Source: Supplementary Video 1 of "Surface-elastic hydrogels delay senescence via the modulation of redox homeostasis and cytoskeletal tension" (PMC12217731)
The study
The authors culture primary human bone marrow-derived mesenchymal stem cells (MSCs) on gelatin hydrogels of different surface stiffness (soft, moderate, hard, or stepwise soft-to-hard) or on rigid tissue culture dishes, and test how the substrate affects cell ageing, redox balance, the cytoskeleton and cell function.

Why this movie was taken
It appears to belong to the cell motility assay. It is a single phase-contrast field with no fluorescent marker. In the gel experiment, serially passaged cells were reseeded on rigid dishes for two days before filming; early- and late-passage cells were also compared. The caption and frames do not say which passage or substrate this movie shows. Coloured numbers and lines are manual tracks of the nuclei of selected cells, made with MTrackJ in Fiji; colours only distinguish tracks. The methods state 18 h of recording at 15-min intervals; the file has more frames than this implies. No clock or scale bar is visible.

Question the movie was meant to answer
How far and how fast do individual MSCs move in this culture condition, and how much do cells differ?

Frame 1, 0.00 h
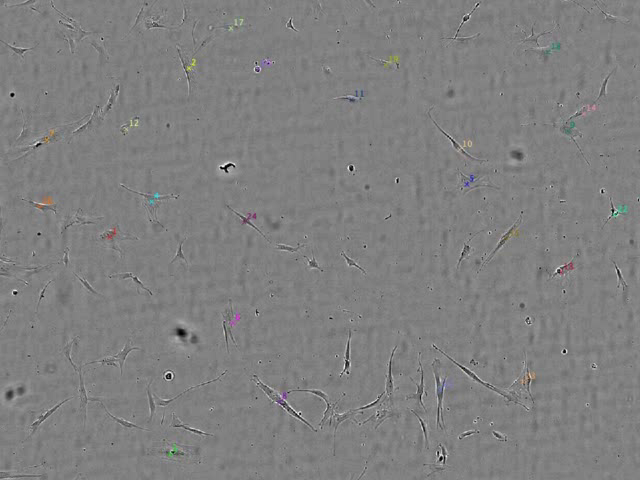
These are primary human bone marrow mesenchymal stem cells, adherent stromal cells that crawl singly by a mesenchymal mode. In such cells generally, Rac- and Arp2/3-driven actin assembly pushes out a lamellipodium, integrin adhesions grip the adsorbed matrix, and myosin II contraction along stress fibres hauls the nucleus forward and peels off the tail. Net speed depends on how well protrusion, grip and rear release are coordinated, and stiffness history and ageing can shift that balance; large, strongly adherent late-passage cells often move slowly. Tracking nuclei measures displacement of the cell body rather than flickering of its edges.

The culture is sparse, so most cells have free substrate around them, although some touch neighbours in small chains. Most are attached and polarised: many are long bipolar spindles, such as cell 10, while others, such as cell 5, are flatter with several processes, suggesting competing fronts and no settled direction. Cell 3 is broad and faint, so probably thinly spread. A few small, bright-rimmed round bodies could be mitotic, loosely attached or dead cells; one frame cannot tell. This variety of shape already predicts unequal motility, but shape alone shows neither speed nor direction, nor does it reveal passage or substrate history.

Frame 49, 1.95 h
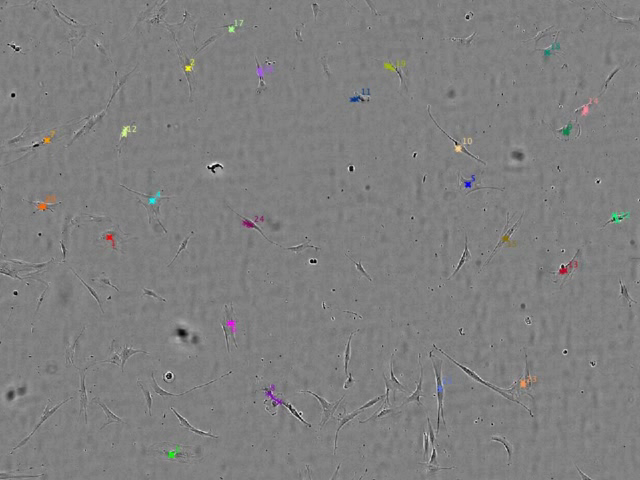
Mitosis is already reshaping several tracked MSCs, while other cells stay put. Cell 9, spread and faint at first, is a sphere by 0.24 h, a doublet at 0.93 h and flattening again by 1.2 h. Cell 8 lies in line with an untracked spindle; it rounds by 0.7 h, is a doublet at 0.93 h, and its two daughters re-spread with ragged, bleb-like edges while the partner spindle keeps its shape. Cell 11 pulls in its processes, is compact and bright-rimmed by 0.93 h, and re-spreads by 1.7 h, so it probably divides too. The small round body right of cell 2, cell 16, was alive: it is two-lobed by 0.24 h and a spindle by 0.7 h, which suggests the end of a division rather than first attachment. An untracked cell below and to the right of cell 24 rounds by 1.6 h and is now a doublet. Nuclear steps made this way are not true crawling.

Cells 1, 4 and 10 barely move their nuclei, so adhesion probably balances traction at several sites. An untracked three-pointed cell between cells 4 and 24 becomes a spindle, and two touching cells below cell 1 part within the first half hour and move apart. Contact inhibition of locomotion could explain that parting, but so could chance release.

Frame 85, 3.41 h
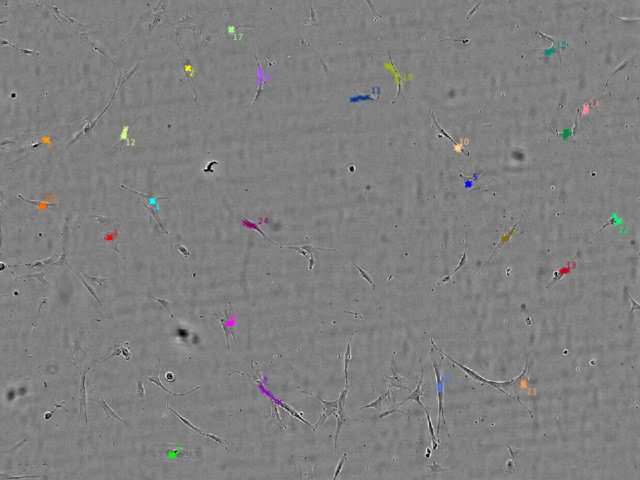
Cell division is now a major source of shape change: several MSCs round up and re-spread within this interval. The clearest is the untracked spindle between cells 4 and 24, which pulls in its tail from 2.19 h, is a bright sphere at 2.43 h, a doublet at 2.68 h, and is elongating again by 3.41 h. Its earlier change from three points to a spindle may therefore have been pre-mitotic retraction. Generally, cells entering mitosis dismantle focal adhesions (PMC9106588) and stiffen their cortex through Ect2 and RhoA (PMC3763371), then reattach after cytokinesis. A cell at lower left also rounds and becomes a doublet by 2.92 h, while the doublet below cell 24 flattens, supporting division.

Cell 10 gives up its long bipolar shape as well. It is compact and bright-rimmed by 2.19 h, keeps only a thin fibre along its old axis, and from 2.68 h extends in both directions along that axis, with a separate dark body on the upper side by 3.16 h. Division in line with the retained fibre is likely, although the marker hides the middle.

Among tracked cells, 11 and 19 advance, and 19 turns along its own long axis, whereas 1 and 4 stay anchored. The daughters of cell 8 spread further, one carrying the track. The culture is proliferative, though this does not reveal passage.

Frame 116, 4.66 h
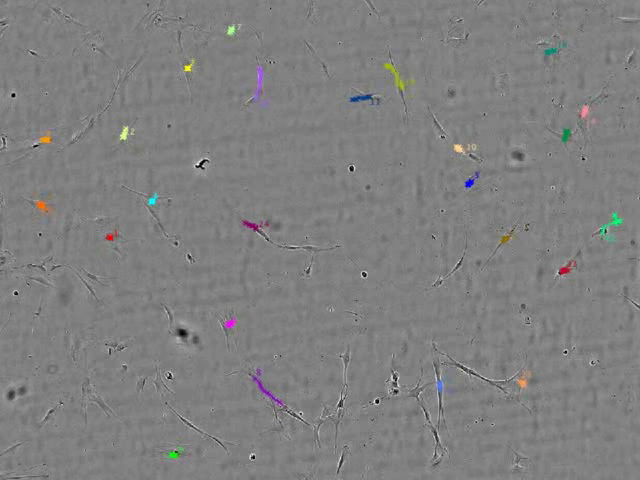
Divisions seen earlier are now resolving into separate, spreading daughters while other MSCs round up. The doublet between cells 4 and 24 narrows in its middle by 3.81 h, and its two bodies then move apart, one ending beside cell 4's tail. This strongly supports division, with daughters probably using renewed integrin adhesion and traction to pull apart, though abscission itself cannot be resolved. The pair below cell 24 also diverges. Cell 10 and the body that formed above it part by 3.85 h, leaving two spindles on one line, as expected for daughters of its recent rounding.

A spindle farther right keeps its shape until 4.26 h, then becomes a sphere by 4.66 h, leaving a thin fibre along its former axis. That suggests mitotic rounding with part of the old adhesion retained. In the stellate group at lower centre, one cell is a sphere at 4.3 h and a doublet by 4.58 h, which makes division likely; its left-hand neighbour is contracting into a sphere now, with its outcome still open.

Migration remains uneven: cell 16, the spindle right of cell 2, moves its nucleus along its axis toward a widening end, and cell 22 advances, while 1 and 4 stay anchored.

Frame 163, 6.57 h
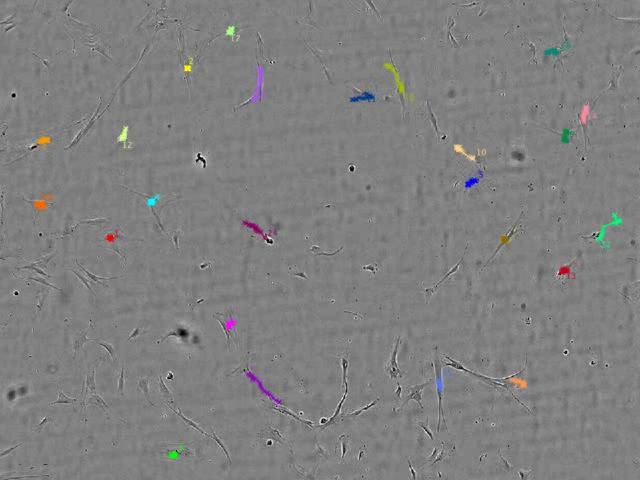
Cells that had rounded are now rebuilding adhesions, while tracked cell 24 loses its extended shape. Its contact with the chain below breaks by about 5.1 h, and a compact, bright body lies at the end of its track by 6.04 h. Actomyosin contraction with adhesion release would explain this; mitotic entry is likely but needs a doublet to confirm, so its latest nuclear step may not be crawling.

Division continues around it. The sphere right of that chain is a doublet by about 5 h and flat by 6.57 h, and a spindle in the lower chain is a sphere at 5.07 h, a doublet at 5.27 h and extended again by 6 h. The lower-centre doublet has spread into separate cells, and its left-hand neighbour goes from sphere to long spindle, so blebbing death now looks unlikely for both. The daughters below cell 4 have also spread.

Cell 11 comes apart into two bodies. A gap opens behind its rounded leading end by 6.04 h, and the track stays with the part that carries the tail. Since cell 11 rounded at about 1 h, these are probably its daughters parting late, though two overlapping cells remain possible.

Cell 10's nucleus moves along its axis mainly before 5.6 h, then slows, suggesting that MSCs switch between holding and moving. Cell 22 continues its advance; 1 and 4 stay in place.

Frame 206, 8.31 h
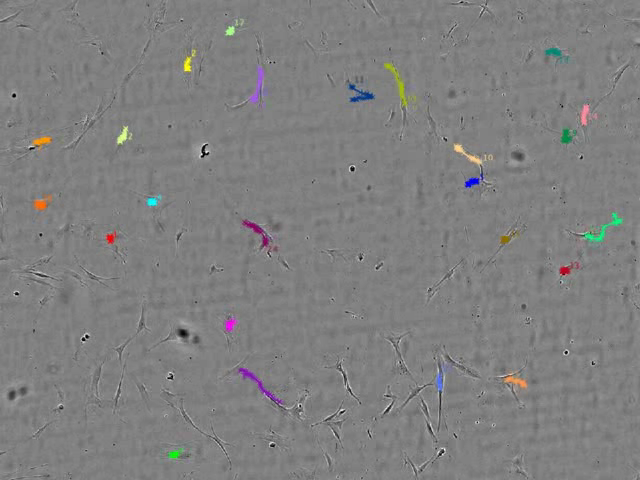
Mitosis and migration are both rearranging cell contacts. The long MSC joined to the lower-right tracked cell rounds into a sphere by 6.85 h, with a thin fibre still running to that neighbour. It is a row of lumps at 7.14 h and flat by 7.46 h, so division is likely, though separate daughters are not clear. The fibre may have guided re-spreading. The contact then parts by 8.31 h, probably as traction exceeded adhesion. In the lower chain, an upright spindle rounds by 7.05 h, is a doublet at 7.22 h and is a spindle again by 7.54 h, a clearer division. Cell 24 re-spreads from about 6.7 h as a ragged, several-pronged body, and a faint second body appears below it by 8.2 h. This favours division, but no clear doublet shows.

Cell 11's track turns back sharply by about 7 h. The body it left at the front is now a separate spindle beside cell 19, so the turn is the tail-bearing daughter or partner moving off the other way, not one nucleus reversing.

Cell 22 keeps extending a leading process, and its nucleus follows steadily right through the interval. Cell 19 also carries its nucleus along its axis. Cells 10 and 5 become linked by a process, while 1, 4 and 13 stay anchored.

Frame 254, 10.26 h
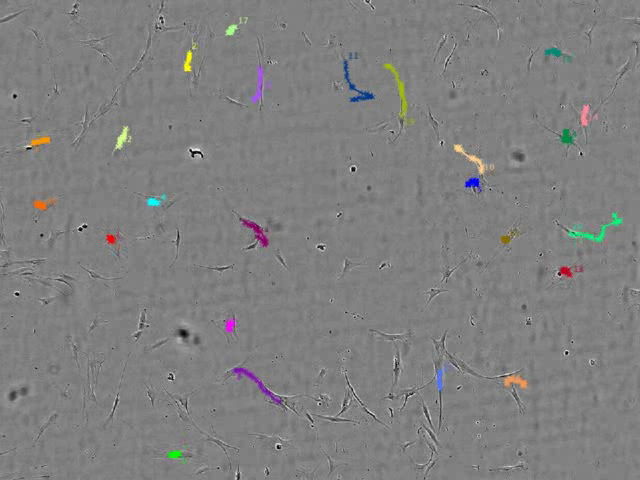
Contact between MSCs is proving reversible, while nuclei follow established leading processes. The gap between the long untracked cell and the lower-right tracked cell closes by 8.64 h, and a continuous thin bridge remains through 10.26 h, so that parting was only brief. Protrusion probably restored the contact, though whether the cells form true junctions cannot be told.

Conversely, the long spindle between cell 5 and that chain resolves into two bodies by about 9.3 h and into two separate, spread cells by 10.26 h. No rounding precedes this, so two overlapping neighbours pulling apart is likelier than division. Mitosis does continue elsewhere: a spindle left of the dark patch is a sphere at 9.65 h, a doublet at 9.97 h and is flattening by 10.2 h.

Cell 10's nucleus moves a short way into the process reaching cell 5, suggesting that cell 10 made that process. Cell 22 carries its nucleus steadily toward its extended tip, consistent with sustained front adhesion and myosin traction, whereas cell 15, the long spindle nearby, barely moves. Cell 11's track climbs in a new direction from about 8.5 h, with the cell body at its tip throughout, so this is crawling by the cell that moved off after its split. Cell 13 stays anchored.

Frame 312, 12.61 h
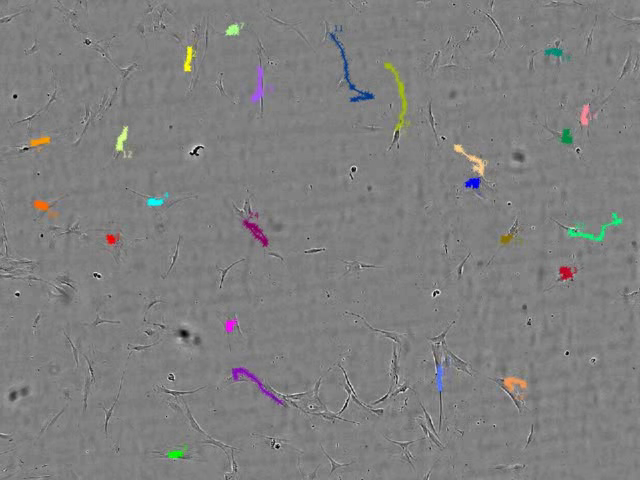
Cell 11 shows persistent migration. Its track climbs steadily and nearly straight toward the top of the field, which confirms crawling by the cell that moved off after its split. Cell 19, to its right, also advances toward its lower tip. Both fit one dominant front with sustained actin protrusion and myosin-driven nuclear transport, whereas 1, 4 and 13 stay anchored.

Mitosis probably continues too. The untracked three-pointed MSC above the lower chain stretches out through 11.84 h, then becomes a compact, bright sphere by 12.20 h and stays round. Rapid adhesion loss and cortical contraction would explain this, but without a clear doublet, detachment or death remains possible. The ragged cell just above it narrows into a spindle by 12.20 h, consistent with lost side protrusions.

The bridge to the lower-right tracked cell persists through 11.84 h, then shrinks to a faint thread or gap as the long neighbour's arm draws back. That tracked nucleus meanwhile bends its path toward the cell's lower process, so traction may be pulling the contact apart.

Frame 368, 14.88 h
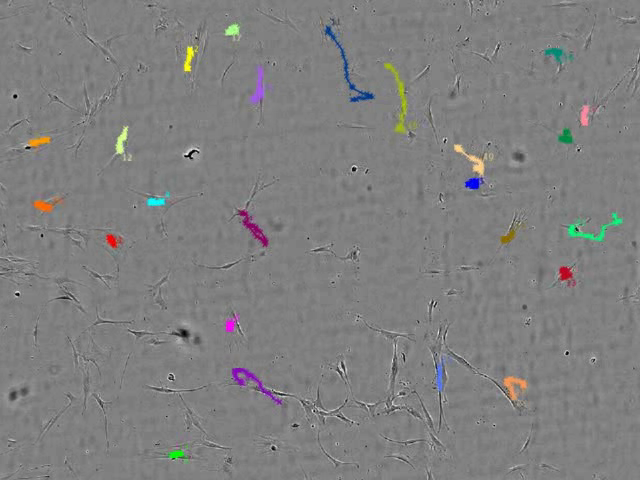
Several MSCs divide at nearly the same time, and two sequences are now clear. The three-pointed cell that had rounded above the lower chain becomes lumpy by 12.97 h, then lengthens into two bodies that lie apart as separate cells by 14.88 h; this settles my earlier doubt in favour of mitosis. The spindle just above it is a sphere by 12.97 h, a doublet at 13.38 h, stretches from about 13.74 h and leaves two spindles along one line. The daughters probably renew integrin adhesion and pull in opposite directions. A sphere in the chain also re-spreads, and a stellate cell farther left compacts by 14.51 h, without a clear outcome yet.

Cell 11 slows. Cell 19, to its right, draws in its processes and is a compact, bright-rimmed body by 12.85 h, widens sideways at 13.38 h and re-spreads by 14.5 h. Its nucleus stalls meanwhile, so probable mitosis interrupts its crawling; the marker hides whether two daughters form. Cell 24 extends forked processes and its nucleus inches toward them, while 1, 4 and 13 stay anchored.

The long neighbour bridges again to the lower-right tracked cell by 13.38 h, so traction had not broken that contact for good.

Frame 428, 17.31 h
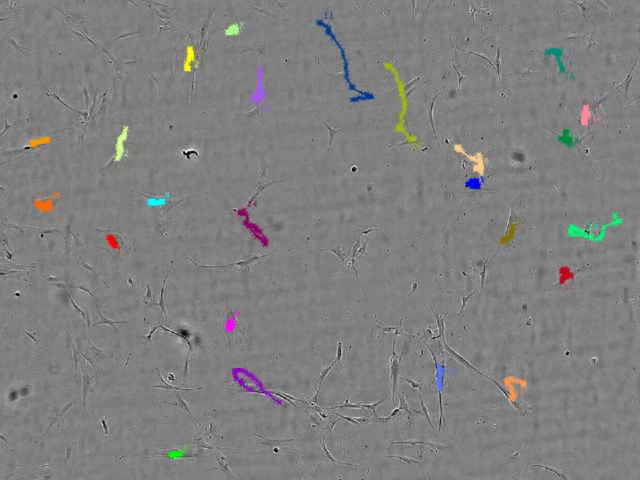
Division keeps pausing and restarting these MSCs, and some migrating cells reverse. The spindle at the upper left of the lower chain rounds by 16.09 h, is a doublet at 16.50 h and is spread again by 17.31 h. A spindle left of the dark patch does the same about 0.4 h later. Both are probably dividing, since cells shed and then rebuild integrin adhesions around division.

Cell 19 moves again in a new direction by 15.69 h, then slows. A second dark body slides the other way along its old track from about 15.3 to 16.8 h, which favours division, with the track following one daughter. A spindle daughter from the earlier in-line division grows a side process and turns nearly upright by 17.31 h, so its axis at birth does not fix its polarity.

Cell 24 loses the processes behind its marker by 16.3 h, while its forked front stays spread, so its rear is letting go. Cell 8 loops back towards its own path, and cell 22 also doubles back, consistent with a new dominant front. Cell 18, previously local, moves steadily downward. Cells 1, 4 and 13 stay anchored, and the lower-right bridge holds.

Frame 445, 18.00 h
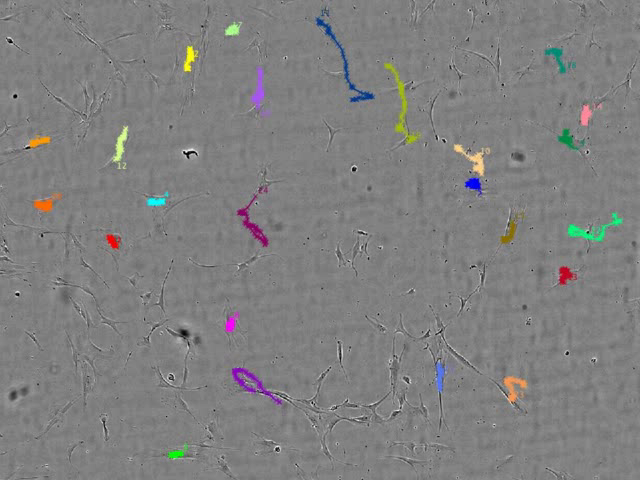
Cell 24 probably completes its forward shift. Its rear processes had already gone, its body thickens ahead of the old marker, and between 17.76 and 17.88 h its track leaps toward the forked front in one long step, leaving the old rear position empty. Where a stretched tail loses its integrin grip, stored tension and myosin II contraction can pull the cell body quickly toward the anchored front. Because the body already looked shifted before the leap, part of that step may be the marker catching up with the nucleus, so its speed should not be trusted.

Contacts between neighbours also shift. The stellate group near the field centre opens into distinct bodies, the upper spindle of the lower chain parts from its partner, and the cells left of the dark patch draw apart. Meanwhile two spindles below the cell right of cell 5 meet end to end.

Cells 1, 4 and 13 stay anchored, while cells 11 and 19 have travelled far. This single culture thus spans a wide motility range, with slow holding punctuated by runs, reversals and probable divisions.

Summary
Sparse human MSCs crawl singly on the dish. In such cells, actin-driven protrusion, integrin grip, myosin II traction and rear release generally set nuclear displacement; none of these is labelled here. From 0 to 18 h, cells 1, 4 and 13 stayed anchored. Cell 19 advanced along its axis in two runs, before about 4.3 h and from about 7.5 to 12.5 h. Cell 22 advanced until about 10.5 h, then doubled back. Cell 11 rounded at about 1 h and came apart into two bodies at about 6 h; the tracked one then ran persistently from about 8.5 to 14.5 h. Cell 8 looped back late, and cell 24 shifted forward near the end, after losing its rear processes by 16.3 h. Mitosis repeatedly interrupted crawling, in tracked cells too: 8 and 9 were doublets at 0.93 h, 10 probably divided at 2.2–3.9 h and 19 at 12.9–14.5 h, and 24 may have divided at 6–8 h. Many untracked cells also divided. Contacts broke and re-formed, so this remained a proliferating, loosely connected population.

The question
The movie answers it partly. Differences between cells are clear in the 18.00 h tracks: cells 1, 4, 5, 13 and 17 leave compact clusters, cells 10 and 22 move modestly, and cells 11 and 19 travel farthest, with cell 11 ending nearly three of its starting lengths away. Path and net displacement also differ, because cells 8, 22 and 24 turn back. The images change in about 75 steps, each held for about six frames, which fits 18 h at 15 min, so timing is good to about 0.25 h. Absolute speed cannot be read without a scale bar. Where a cell divides, its track follows only one daughter, so tracks 8, 9, 10, 11, 19 and perhaps 24 mix crawling with division. Compared with the paper's four companion movies, and assuming the same magnification, this is the least motile field: the median track span is about half that of three of them and two-thirds that of the fourth. Their conditions are not stated in the files, so the difference cannot be assigned to passage or substrate.

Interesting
1. Cells 1, 3, 4 and 13 neither travelled nor rounded at any step, whereas most long tracks (8, 11, 19 and perhaps 24) belong to cells that probably divided. Cell 9 divided but stayed local, and cell 22 travelled without visible rounding, so the link is loose. In microchannels, highly migratory human MSCs were more proliferative and less senescent (PMC11538215). The anchored cells may thus be non-cycling or senescent, but division itself may also restart movement. Confidence is low. Staining the filmed field for p21, SA-β-gal and EdU would test this.

2. Cells 8 and 24 came back along or beside their earlier routes. Cells might follow fibronectin they deposited, or simply repolarise. The return is clear in both tracks, but cell 24's followed its rounding, so that track could follow a daughter. The cause is a guess. Labelled fibronectin and paxillin, with a nuclear marker, would help.

3. Rounded cells kept thin fibres (cell 10 at 2.2 h, others at 4.66 and 6.85 h), and two pairs of daughters separated in line (cell 10 by 3.85 h; an untracked pair at 13.7–14.9 h), although one later turned. In other cells, retraction fibres guide daughters back into the mother's footprint (PMC7614879). Confidence is moderate for the fibres, low for guidance here. Live integrin and actin imaging, with laser cutting of the fibres, could test it.

